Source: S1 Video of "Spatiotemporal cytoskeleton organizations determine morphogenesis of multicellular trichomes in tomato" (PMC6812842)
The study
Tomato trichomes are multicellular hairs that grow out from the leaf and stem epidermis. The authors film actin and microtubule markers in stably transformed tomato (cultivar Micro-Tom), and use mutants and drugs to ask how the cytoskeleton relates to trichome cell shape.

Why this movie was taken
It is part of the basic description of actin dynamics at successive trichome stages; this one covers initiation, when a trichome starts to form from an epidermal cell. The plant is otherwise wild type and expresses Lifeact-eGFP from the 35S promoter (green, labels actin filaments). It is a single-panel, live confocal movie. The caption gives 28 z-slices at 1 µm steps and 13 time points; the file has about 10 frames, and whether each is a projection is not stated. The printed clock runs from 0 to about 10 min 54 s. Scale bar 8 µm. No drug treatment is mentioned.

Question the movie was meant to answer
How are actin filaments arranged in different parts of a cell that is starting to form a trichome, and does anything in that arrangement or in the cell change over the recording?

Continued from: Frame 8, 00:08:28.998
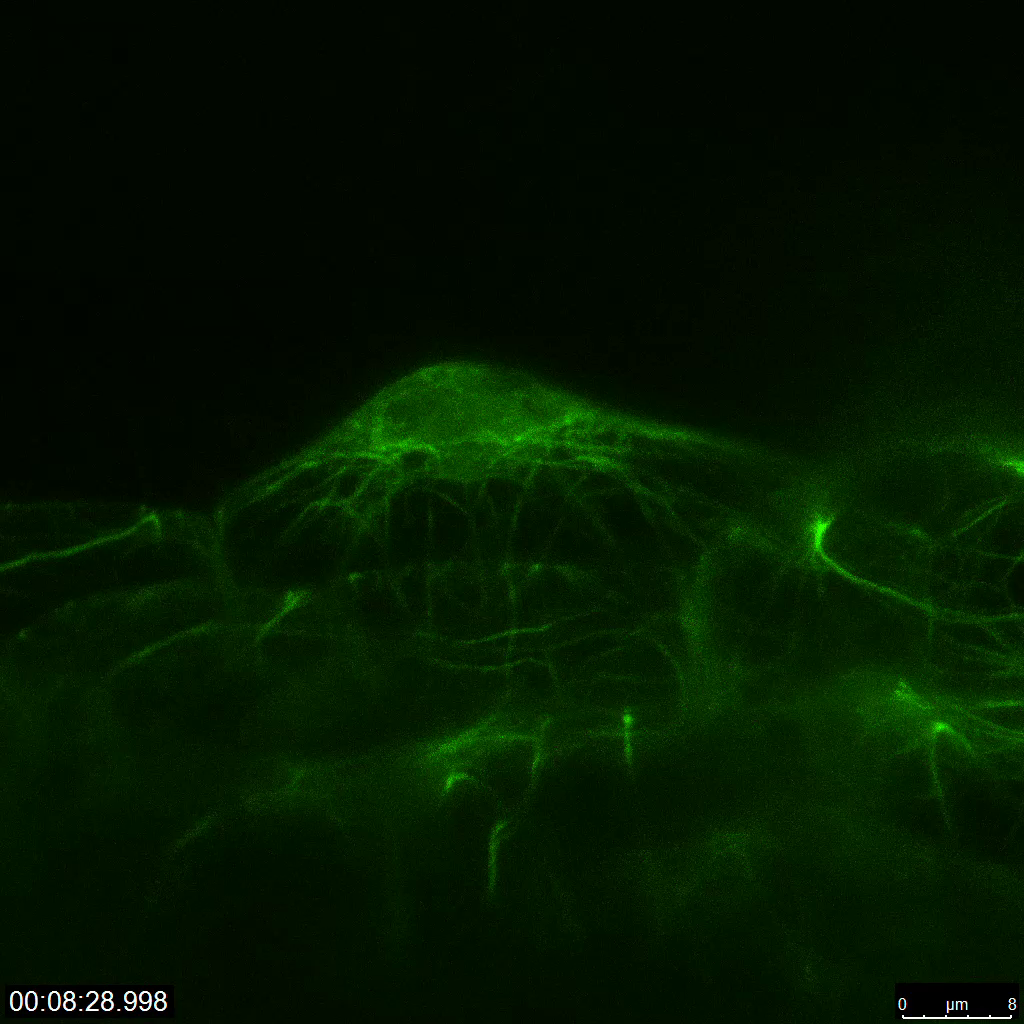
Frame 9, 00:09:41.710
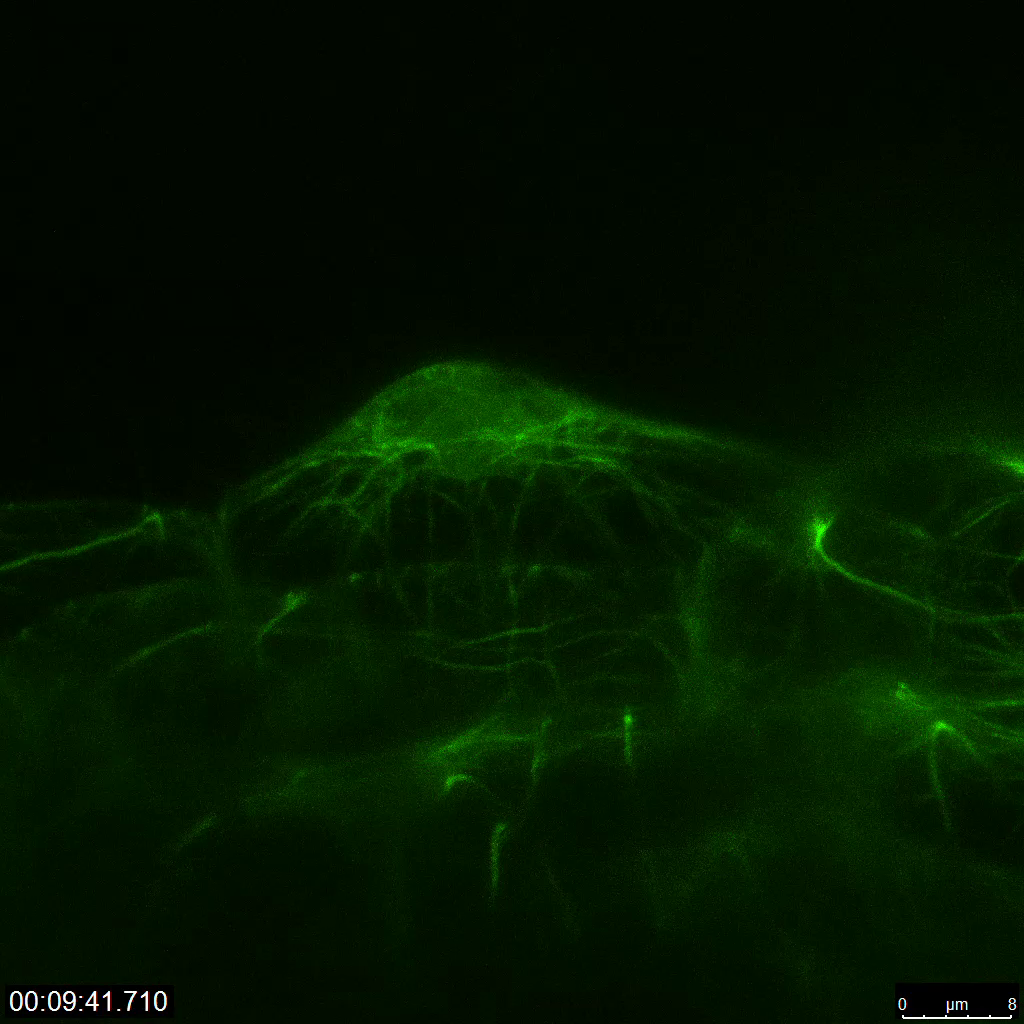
The initiating cell still maintains its polarized actin scaffold at nearly ten minutes, with the cap mesh, basal strands and deep crosswise bundles all matching. Deep in the cell, the lower crosswise bundle has partly regained a rounded downward bend. Its return supports a flexible bundle under fluctuating tension or sliding rather than one-way zippering, though slight refocusing remains possible. A faint strand again runs between the crosswise bundles, as it did at 02:25 and 03:38, while the cap-to-base strand crossing them is patchier at its lower end, consistent with local filament turnover or a shift in depth.

Under the cap, the bundle still hooks over the small unlabelled space, but the space is now only about 1.1 µm deep, against 1.7 µm at the start, and its lower rim is less distinct. It has flattened steadily from below as the underside of the cap drew outward by about 0.6 µm. That suits a small vacuole or a cytoplasmic gap better than a rigid organelle, though its identity is unmarked.

The dome shows no measurable advance relative to its neighbours, so its own outgrowth is probably below about 3 µm per hour. Actin polarity persists without detectable expansion of the dome on this timescale.

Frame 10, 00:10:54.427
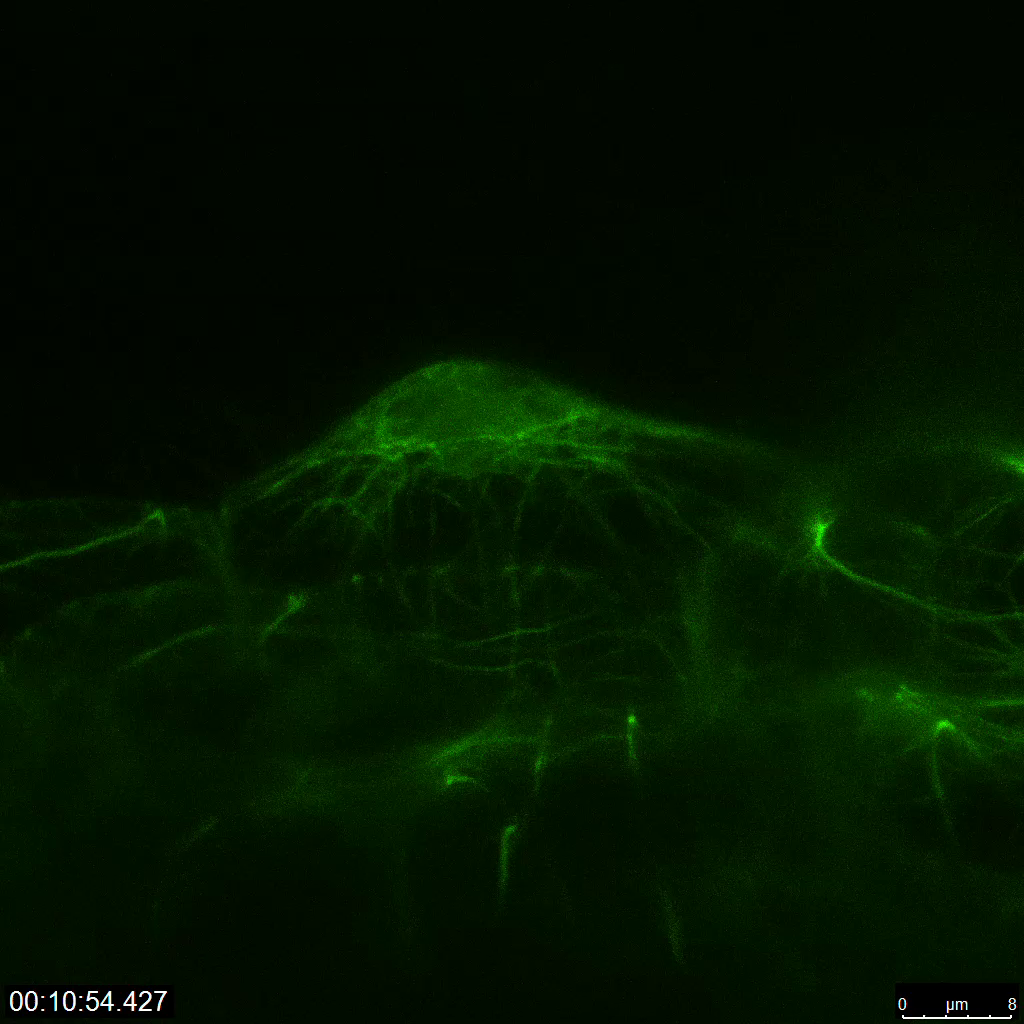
The initiating cell ends the recording with its polarized actin scaffold intact: fine mesh in the cap, strands fanning to the base and crosswise bundles deeper down. Actin still borders the smooth oval area along its side and underside, no more strongly than before. A basket of filaments around a nucleus would fit, but no nuclear marker confirms it.

The clearest change is under the cap, where the small unlabelled space has lost its lower rim and seems to open onto the dark, probably vacuolar, region below. The cap's underside now lies about 0.8 µm farther outward, relative to the dome surface, than at the start. A small vacuole may be merging with the main one, or the thin cytoplasm between them may have drained away; a depth shift is also possible, since deeper tissue dims sharply here.

Below the initiating cell, one short, thick cable has shifted roughly half a micrometre farther than the cables around it, so it probably slid or swung rather than drifted with the tissue.

The dome shows no measurable advance relative to its neighbours over 11 minutes, so its own outgrowth is probably below about 3 µm per hour. The cell thus sustains regional actin differences while individual strands flex; whether this pattern guides growth cannot be judged from this movie.

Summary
An epidermal cell starting a trichome holds an inside-to-outside actin polarity while adjusting its strands. Turgor probably supplies the expansion force and wall yielding the direction. At 00:00 the cell already bulges about 10 µm. Its dome holds a fine actin mesh around a smooth oval area, possibly the nucleus. Thin strands fan from there across probable vacuole, and longer bundles run crosswise deeper down.

This layout persists to 10:54, and most larger strands can be matched throughout. Single cortical filaments in Arabidopsis hypocotyls last 15–20 s [PMC13280191], so these are probably bundles with internal turnover. Fine strands beneath the cap bow, fade and return (03:38–08:29). A deep bundle alternates between rounded (01:13, 03:38, 07:16) and angular (04:51, 06:03, 08:29), suggesting fluctuating tension, sliding or crossing strands at slightly different depths. The one steady change is in the cap: its underside draws outward by about 0.8 µm relative to the dome surface.

The surface of the dome and its neighbours rises together by 0.7–0.9 µm, deeper bundles by only about 0.4 µm, so drift with some swelling or tilt is likely. No dome-specific outgrowth is measurable (below about 3 µm per hour). Signal falls about 40%, probably through bleaching, so late loss of faint strands is not reliable evidence of disassembly.

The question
The movie answers partly. It is clear on arrangement: fine mesh and diffuse cytoplasmic signal in the cap, thin strands toward the base, and crosswise bundles deeper down, from 00:00 to 10:54. Strand changes are local and largely reversible, with no switch in overall organization; the cap slowly thins from the vacuole side. Outer cell shape does not measurably change relative to neighbours. In the study's one-cell-stage movie, many strands rearrange within about 72 seconds, so this cell's actin is comparatively static; one cell per stage cannot show that stage is the reason.

The movie cannot show how the pattern arose, because the bulge already exists. Nor can it show whether the pattern drives growth, since actin is not perturbed. Frames 73 seconds apart miss single-filament dynamics, and uncertain projection leaves cortical cables and transvacuolar strands hard to separate.

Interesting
1. The smooth oval area stays in the dome, bordered by actin from 00:00 to 10:54. The nucleus may be held at the outgrowth site. Moderate confidence in the actin border, lower in its identity. Test with a nuclear marker, then brief latrunculin treatment or myosin XI disruption.

2. As the cap's underside draws outward, the small unlabelled space beneath flattens from about 1.7 to 1.1 µm by 09:42 and loses its lower rim at 10:54, while its upper edge keeps pace with the dome. The vacuole may be enlarging toward the dome and absorbing a smaller one. Moderate confidence in the thinning, low in the cause, because a depth shift could contribute. Test with tonoplast and plasma-membrane markers in full z-stacks.

3. A neighbour's thick cable ends in a bright, flared spot near the dome's base from 00:00 to 10:54, with fine strands radiating from it. It may be anchored at the wall. Moderate confidence that it persists, low that it is an anchor: the cable may simply turn in depth. Test with a wall stain, 3D reconstruction, and laser cutting to see whether it recoils.

